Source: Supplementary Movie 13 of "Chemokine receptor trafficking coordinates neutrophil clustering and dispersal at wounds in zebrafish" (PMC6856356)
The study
The authors cut the ventral fin of anaesthetised 3-day-old zebrafish larvae with a scalpel blade, film neutrophils in the living animal, and test what the chemokine receptors Cxcr1 and Cxcr2, and changes to their cytoplasmic tails, do to neutrophil behaviour.

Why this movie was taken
It compares three versions of Cxcr1, each expressed in neutrophils (lyz promoter) of larvae lacking their own cxcr1. Left: normal Cxcr1. Middle: Cxcr1-ala, with the C-terminal serines (candidate phosphorylation sites) replaced by alanines. Right: Cxcr1-chim, with the C-terminus replaced by that of Cxcr2. Each receptor carries a fluorescent timer tag (FT); only its sfGFP part is shown (green), so green marks the tagged receptor in neutrophils. W = wound. Confocal stacks, one larva per panel, zoomed-out view. One frame every 30 s, starting about 2 h after wounding; no clock is printed. Scale bar 32 µm.

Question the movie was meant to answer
How do neutrophils carrying each Cxcr1 version move and distribute themselves around the wound, and do the three differ?

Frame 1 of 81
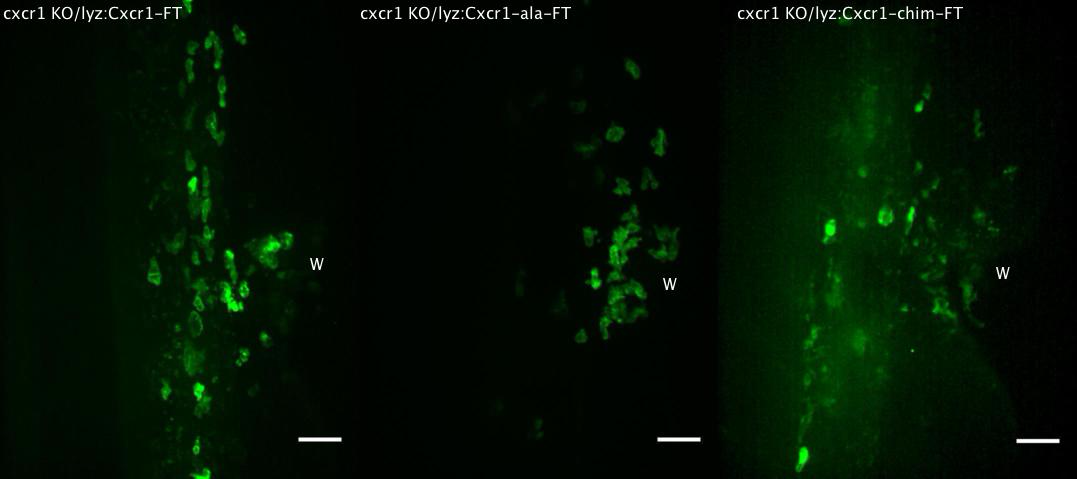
Neutrophils reach a fin cut by crawling out of the vessels and the caudal haematopoietic tissue, where they are made and stored, and steering up gradients of Cxcl8-family chemokines. These ligands activate Cxcr1, a G-protein-coupled receptor that drives polarised, actin-based migration. In related receptors, phosphorylation of C-terminal serines recruits arrestin, which uncouples the receptor and promotes its internalisation, so the tail can limit how long a cell responds. The experiment varies that tail: normal, without the candidate phosphorylation sites, or replaced with Cxcr2's. Lacking their own cxcr1, these neutrophils depend on the transgene for Cxcr1 signalling, though other receptors can still guide them.

By about 2 h, recruitment is well under way in all three larvae. With normal Cxcr1, many neutrophils remain in a file along the body, probably in or beside the haematopoietic tissue, and a smaller group has gathered near the wound. Most visible Cxcr1-ala neutrophils are already beside it, many touching in irregular clumps, with protrusions suggesting active migration. Cxcr1-chim neutrophils are looser around the wound, with others along the body; many carry weak, patchy receptor signal, making cells harder to count. One frame and one larva each cannot separate receptor effects from differences in expression, neutrophil number or wound.

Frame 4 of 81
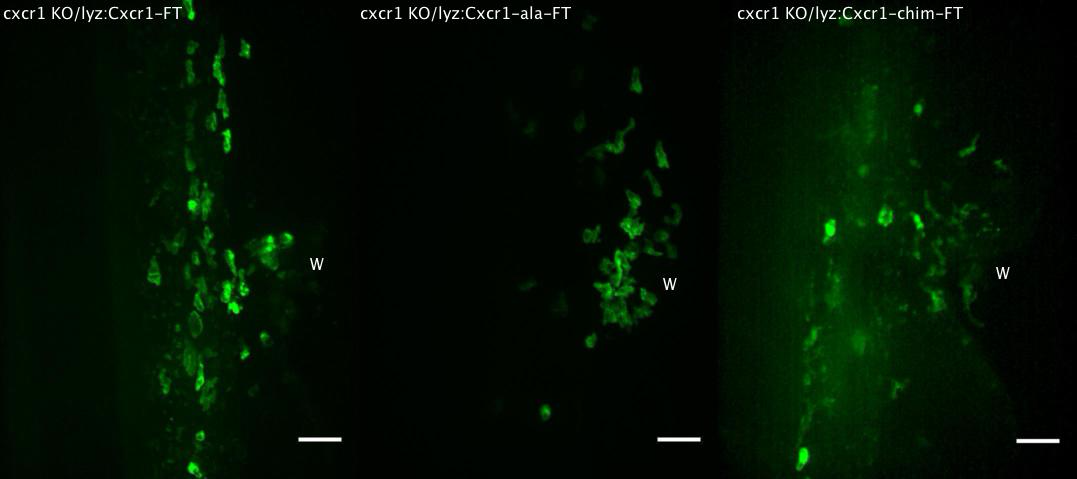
Neutrophils carrying Cxcr1-ala are motile at the wound, so crowding there has not immobilised them. Over 90 s, a rounded cell above the main clump stretches and meets a dimmer neighbour, forming a long, bent profile. A compact, bright cell beside the clump rounds up, then merges into its edge. The small group nearest the wound loosens into separate cells, while the lower clump becomes more compact. Such reshaping within 30 s probably reflects actin pushing out new fronts while myosin contracts the rear; the clump is a dynamic gathering whose members exchange contacts. Recruitment also continues: a lone cell above and another below each crawl roughly 12 µm toward the crowd.

With normal Cxcr1, most of the file and the wound group hold position, but the outer row of the file is moving. A cell in the fin fold crawls about 11 µm toward wound level, and file cells just inward shift the same way, so some are responding. One Cxcr1-chim neutrophil in the fin travels about 20 µm toward wound level; those near the wound elongate and reposition without forming a comparable clump, while several bright cells near the body stay put. This is too short to establish a receptor-dependent difference.

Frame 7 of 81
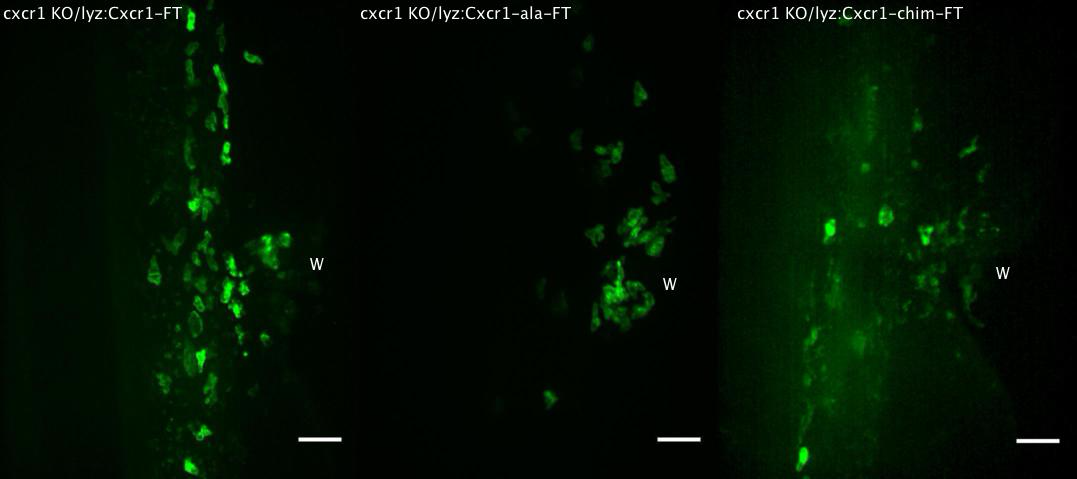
Cxcr1-ala neutrophils are reorganising at the wound rather than simply piling up. Over 90 s, scattered cells above the main clump converge into a second cluster, while cells bridging the two groups shift away and leave a gap. Within the main clump, wound-facing cells form an arc around a signal-free space, perhaps an unlabelled cell or debris. A cell just below it elongates alongside its edge, and the bent profile above shortens into a compact, lobed shape, mostly within the first 30 s, as expected if myosin pulls in its extensions. These cells may be following shared local cues: in other work, swarming neutrophils attract one another with LTB4 (PMC7372224). Wound geometry could also gather them. The lone cells above and below each advance another 9–11 µm or so toward the crowd, so newcomers are still on their way.

Most neutrophils with normal Cxcr1 hold position, and the wound group persists, but cells along the outer edge of the file keep crawling toward wound level, and the fin-fold cell advances another 8 µm or so. One bright Cxcr1-chim neutrophil advances slightly toward the wound, while brighter cells nearer the body stay still. The total near each wound does not clearly change over so short a time.

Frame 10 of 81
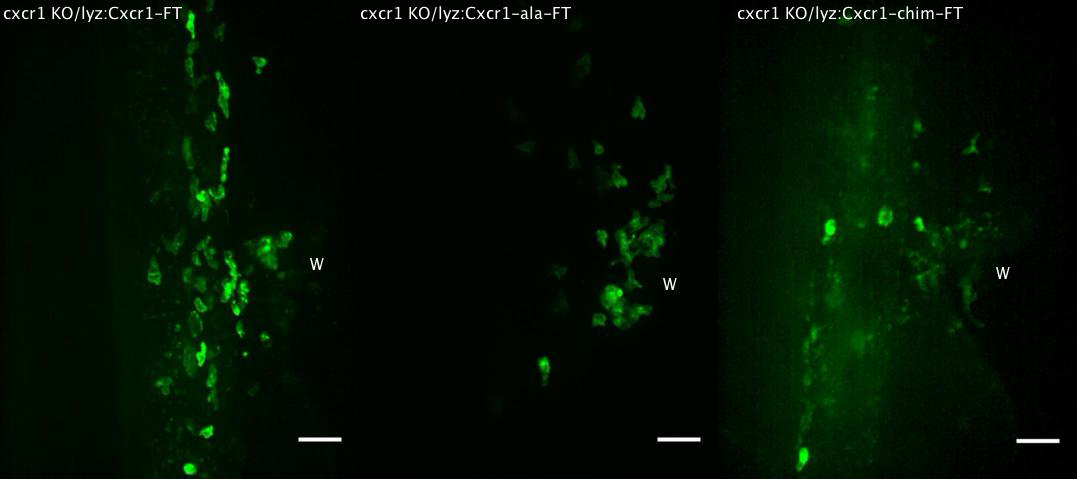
Cxcr1-ala neutrophils are trading places between clusters, so the lower clump is shrinking while the upper one grows. The arc around the signal-free space opens on its wound-facing side within 30 s; a cell from its upper edge then separates and crawls to the upper cluster. A second cell leaves the top of the clump, stretches across the gap and joins the same cluster. The arc was thus a transient arrangement, and leaving one cluster for another suggests that cells compare competing local cues, perhaps LTB4 or chemokine made by neighbours. Below them, a lone neutrophil travels roughly 20 µm toward the clump with a broad, bright front and narrow tail, a typical polarised crawl, so guidance still works outside the crowd.

With normal Cxcr1, the leading cell of the outer file makes a clear run toward wound level. It stretches to almost 40 µm as its front advances about 25 µm in 90 s and touches cells beside the body, while its rear barely follows; such a shape fits a cell pulling itself along a narrow track. Others follow behind it, and the wound group holds. The bright Cxcr1-chim neutrophil that had advanced backs off slightly and rounds up, so its advance was not sustained.

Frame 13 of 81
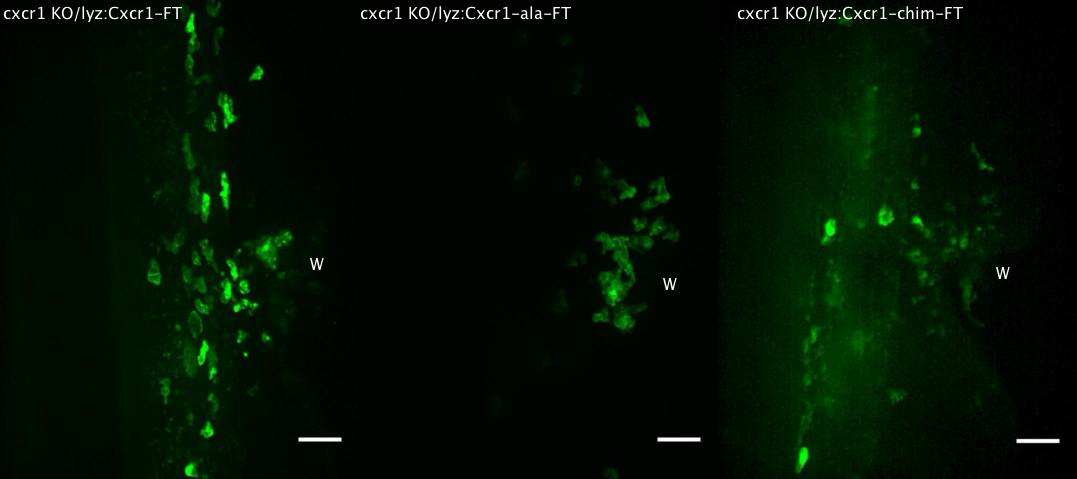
Cxcr1-ala neutrophils are rejoining across the gap, which weakens the earlier picture of one cluster simply growing at the other's expense. The upper cluster loses its rounded outline within 30 s and flattens into a band. Its wound-facing cells then separate, while a thin, stretched cell curves down from it to meet the lower clump, and by 90 s a continuous column links the two. This back-and-forth suggests weak, shifting local attractants, perhaps made by the neutrophils themselves, with no cluster holding a lasting advantage. The lone neutrophil below advances slightly, then shrinks and dims to a barely detectable remnant by 90 s, probably by crawling out of the best-imaged depth, though death is possible.

The leading normal-Cxcr1 cell pulls in its rear and moves on down the file, as expected when contraction catches up with an advanced front; it loses contact with the cells beside the body. A tight group beside the body loosens, while the wound group persists. One Cxcr1-chim neutrophil elongates as it moves toward wound level; another appears farther from the wound, without forming a clump.

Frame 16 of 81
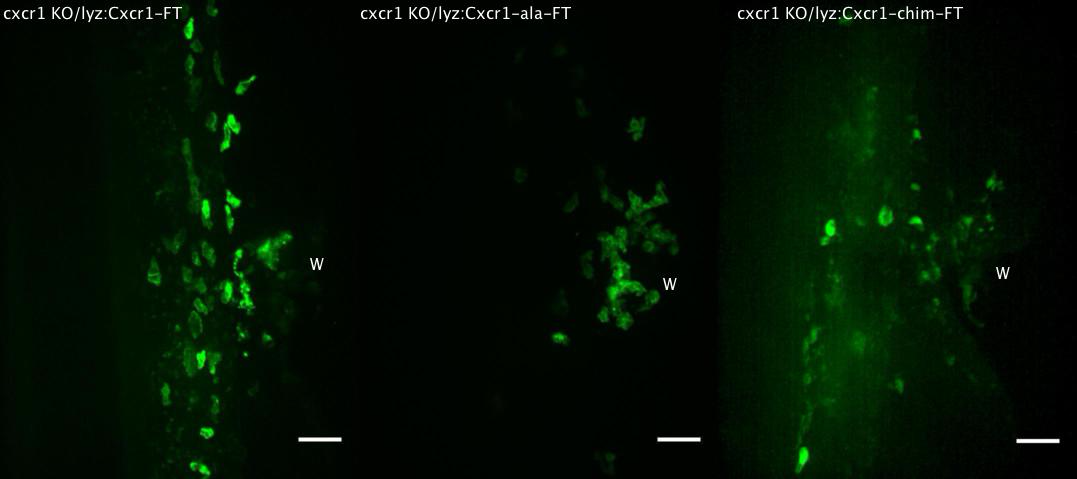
Neutrophils with normal Cxcr1 now deform strongly as they move. One between the file and the wound group sends a thin arm toward that group within 30 s, then becomes a beaded strand whose lower end meets two rounded cells. It is probably squeezing through tight tissue or leaving a tail, although fragmentation is possible. In the fin fold above, a compact cell pushes out a front, becomes dumbbell-shaped, then shifts its bulk forward and trails a thin tail; its centre holds still for about a minute, then jumps roughly 14 µm toward the body and wound level within 30 s. This stepwise travel fits a front that extends first and a rear that contracts later. Just inward, a long profile resolves into two separating cells, and the leading file cell also opens into two, now just above the wound group.

Cxcr1-ala neutrophils stay linked across the former gap, and wound-facing cells again form an arc. The dimmed cell below the clump can be followed as faint signal until it brightens about 18 µm farther on, so it had changed depth rather than died, and it is still heading for the crowd. One Cxcr1-chim neutrophil travels about 20 µm along the fin toward wound level, then becomes compact, so this receptor does not prevent efficient crawling.

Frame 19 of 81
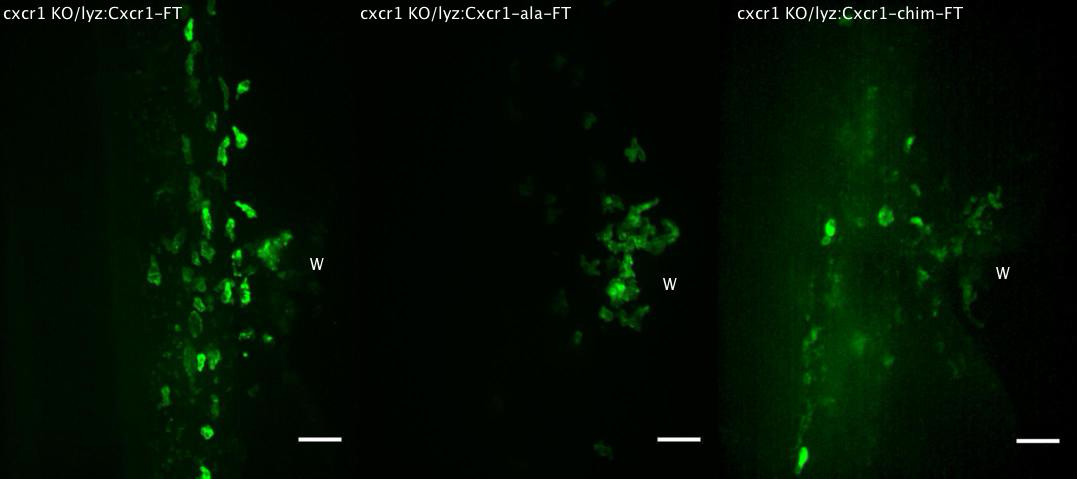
Neutrophils with normal Cxcr1 are diverging in behaviour: some keep approaching the wound group while another stops short. The fin-fold cell that had been heading bodyward draws in its tail, rounds up within a minute and then stays within about 2 µm of the same spot, so its run has ended. Loss of a single front, a weaker cue or a tissue barrier could each explain this. Below it, a touching pair separates. Just above the wound group, a compact cell stretches, becomes dumbbell-shaped and shifts about 10 µm outward toward the group, as if squeezing its body through a narrow space. The beaded strand thins to scattered spots between compact upper and lower bodies, so it was probably a tether or tail being retracted or shed.

In the Cxcr1-ala larva, the wound-facing arc collapses as the lower clump compacts. A lobed cell above moves nearly 20 µm toward the crowd; the small cell below also approaches by about 17 µm but dims, perhaps changing depth. Cxcr1-chim neutrophils near the wound elongate and rearrange but remain loose, while bright cells near the body stay put.

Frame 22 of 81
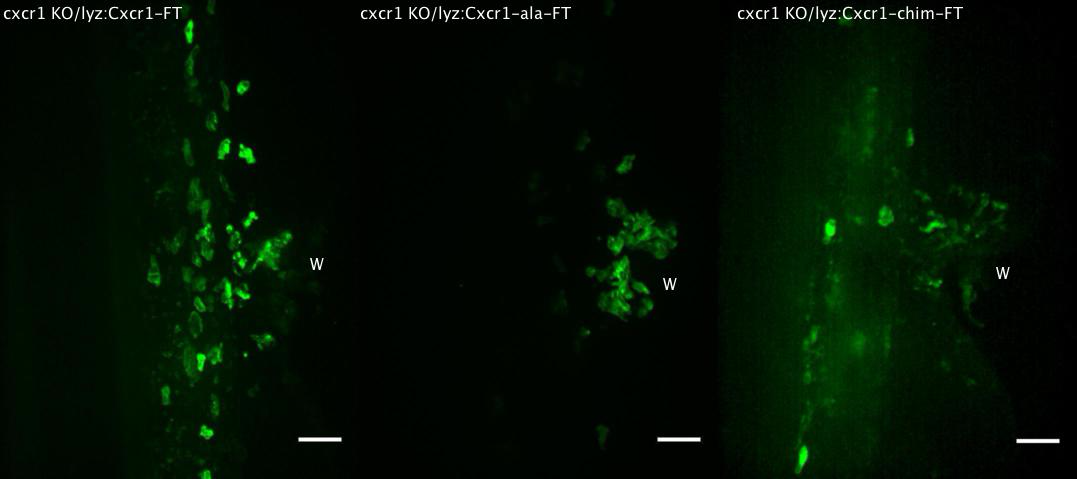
Neutrophils with normal Cxcr1 are now deforming most strongly beside the wound group, and one appears to reach it. The outer of two neighbouring cells below the group stretches within 30 s into a long strand toward it; by 60 s an elongated upper piece lies against the group's bodyward edge while a compact body stays below. Either two overlapping cells parted and one went on, or a tether broke. Above, an elongated cell rounds up, forks, then extends one arm, advancing only several micrometres toward the group. Competing fronts probably resolved into one. Several file cells have rim-like receptor signal, whereas those between the file and the wound are beaded; this could mean ligand-driven internalisation, but the rimmed cells do not move and may differ in other ways.

Cxcr1-ala neutrophils draw in their wound-facing arms, and the broad column between clusters narrows to a slender contact, so their joining was again temporary. The lobed cell above compacts and moves another 10 µm or so toward them.

Cxcr1-chim neutrophils elongate and gather into a loose band near the upper wound, leaving a gap below. They can therefore congregate, though less compactly than Cxcr1-ala cells here.

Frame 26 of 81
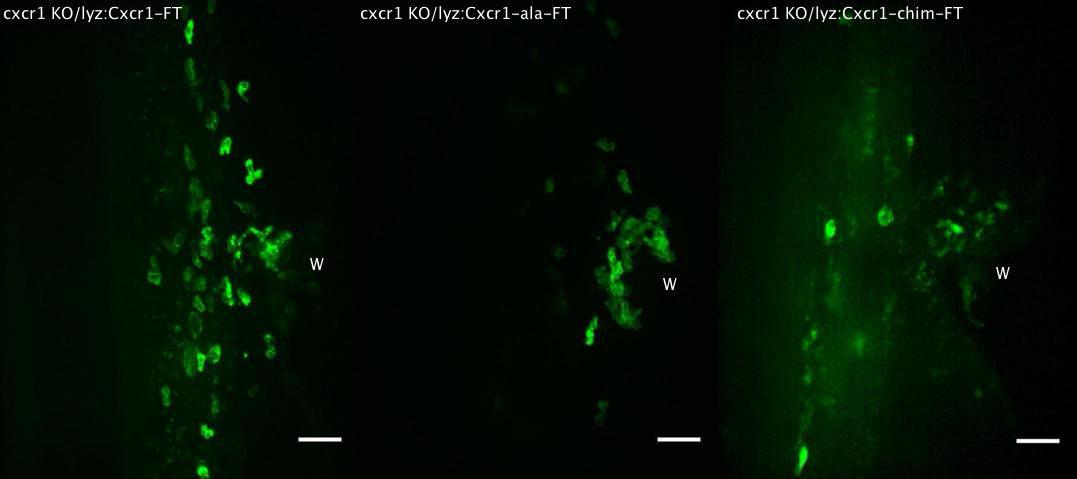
Cxcr1-ala neutrophils have closed the gap again, and their two clusters now form one crescent along the wound. The slender contact thickens within a minute as cells from both sides move in and stretch along it. A lower wound-facing cell briefly trails on a thin curved arm, then draws back into the column by 90 s. Repeated parting and rejoining fits short-range cues from neighbours or the wound margin, though shape alone cannot identify them. Two outside cells orient toward the crowd: the one above becomes multilobed, then elongates and advances roughly 12 µm, while the one below brightens and stretches without advancing, probably rising into better view before committing to a front.

In the normal-Cxcr1 larva, the wound group takes in cells. The piece lying against its bodyward edge is no longer separate within a minute, so it has probably been absorbed, and above it an arm-bearing cell touches the group by 90 s, broadening it bodyward. A brighter neutrophil in the fin fold moves about 14 µm toward wound level, extending several lobes as if testing competing fronts. One Cxcr1-chim neutrophil advances about 10 µm woundward and compacts, but its neighbours remain loose. Attraction therefore persists in all three larvae.

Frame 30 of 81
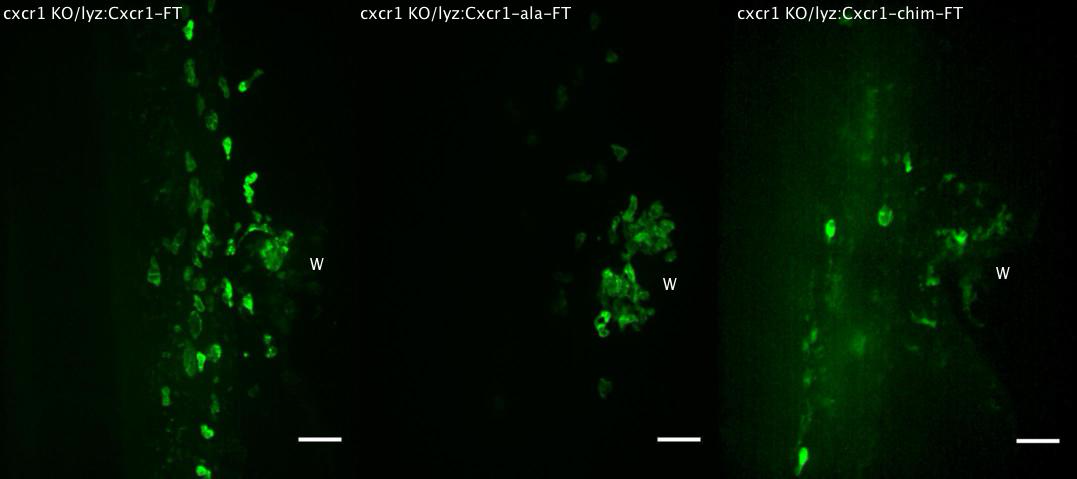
Cxcr1-ala neutrophils show again that their clusters are temporary, while cells outside still find them. The crescent breaks within 30 s as a lower group separates from the middle, and the upper cluster becomes nearly detached. By two minutes the lower groups have merged, leaving only a slender link above. The cell waiting above elongates, crawls almost 20 µm and joins the upper cluster, while two cells nearer the body move roughly 15–20 µm woundward, so attraction extends beyond the crowd. The cell below forks, then rounds into a figure-eight and touches the clump; its bright rims suggest much receptor at the surface. That would fit poor internalisation, though the dark centres could also be vacuoles or nuclei.

The normal-Cxcr1 wound group tightens into a rounder clump, with a thin arc of signal curving along its bodyward side, so compact clustering is not unique to Cxcr1-ala. One Cxcr1-chim neutrophil travels roughly 18 µm toward wound level, but those near the wound remain loosely spread.

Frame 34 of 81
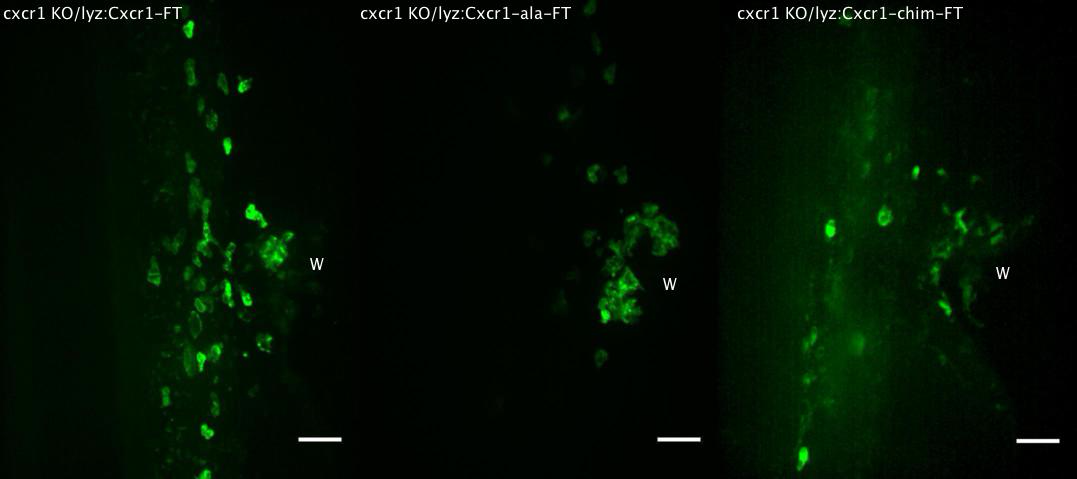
Neutrophils carrying Cxcr1-ala are still being drawn in from outside the crowd. Four cells strung out along the fin above it each shift roughly 12–18 µm toward it over two minutes, another enters view behind them, and the cell below crawls about 20 µm upward. Convergence from opposite sides fits a source at the wound or in the crowd itself. Meanwhile the two clusters part, then rejoin by 90 s through a thick column, and the upper one opens into an arch. The figure-eight cell packs into the lower edge.

In the normal-Cxcr1 larva, the signal curving beside the wound group shortens within a minute and is gone by 90 s, so it was probably a stretched cell or tail being reeled in. The bright lobed neutrophil above streamlines and moves about 20 µm toward the group, fastest during the first minute, then slows and extends a blunt front toward it without joining.

One Cxcr1-chim neutrophil below the loose band moves about 17 µm closer, but its neighbours elongate without compacting.

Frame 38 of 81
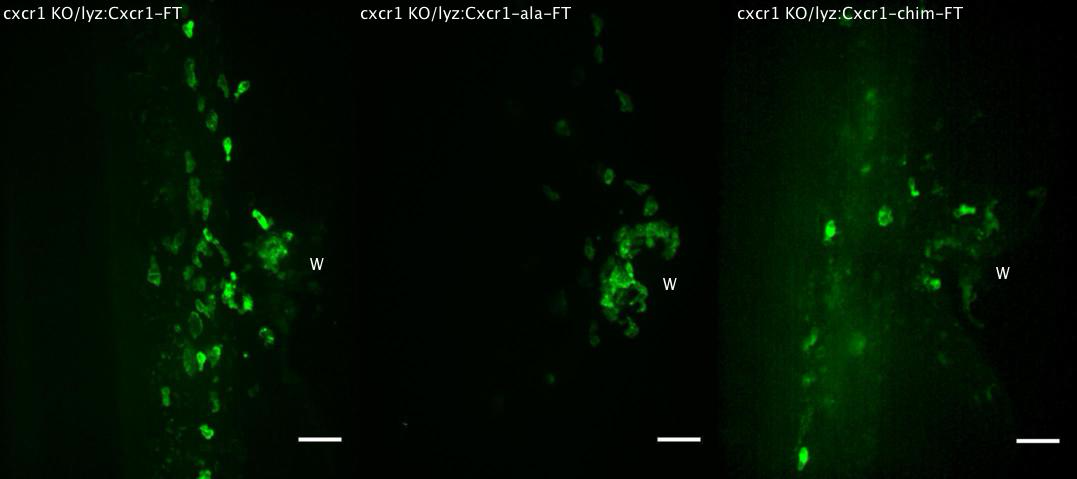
Cxcr1-ala neutrophils keep feeding inward from the fin while the crowd rebuilds itself at the wound. The arch in the upper cluster fills within 30 s, a column thickens to link the clusters, and by two minutes the arch has reopened and the link has narrowed. The wound-facing edge of the lower clump again encloses a signal-free space, first as a triangle and then as a ring, at almost the same place as before, so something there may repeatedly draw cells around it. In other zebrafish wounds, swarms form around a dying pioneer neutrophil (PMC8298094); debris or an unlabelled cell remains possible. Four cells above shift about 10–25 µm toward wound level and the cell below moves up about 14 µm, but one perched on the upper cluster stays put and ends up separate: reaching the crowd does not mean joining it.

In the normal-Cxcr1 larva, a cell at the edge of the file stretches out to meet a beaded neighbour, so that within a minute a strand about 55 µm long runs down to the cells below the wound group; it parts by two minutes, again as if cells were dragged thin by tight tissue. The bright neutrophil narrows into a rod, advancing only about 5 µm. One Cxcr1-chim cell below the loose band appears to move about 20 µm up into it, yet the band stays open.

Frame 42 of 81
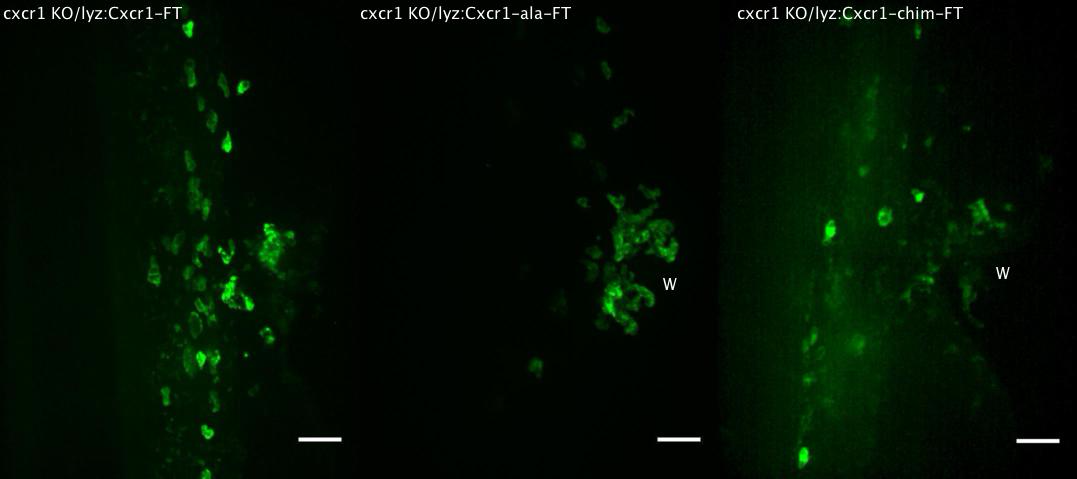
Neutrophils carrying normal Cxcr1 also complete the journey into a crowd. The bright rod-shaped cell that had stalled beside the wound group shortens and touches it within 30 s, then becomes part of its upper edge by two minutes, enlarging the group. It came from the upper file, roughly 100 µm away along its path, so the wound still draws cells from a distance here. Its delay fits a cell re-forming its front after squeezing through tissue, or one waiting for a stronger local cue. Just inward, the cell that had stretched from the file pulls in and bends into a forked arch.

In the Cxcr1-ala larva, the upper cluster takes in newcomers. The cell perched above it links up within a minute, so its separateness was only temporary, and another moves about 20 µm to reach the edge. The link to the lower clump thickens, then breaks, and the ring below opens into a hook. Below and bodyward of the clump, a faint streak about 40 µm long, aligned with the body, appears for a single frame. A shorter one flickers on above, so these are probably cells carried quickly past, perhaps in a vessel, rather than protrusions.

Cxcr1-chim neutrophils near the upper wound draw into a small, irregular group, while the lower compact cell spreads and dims, leaving the band more divided.

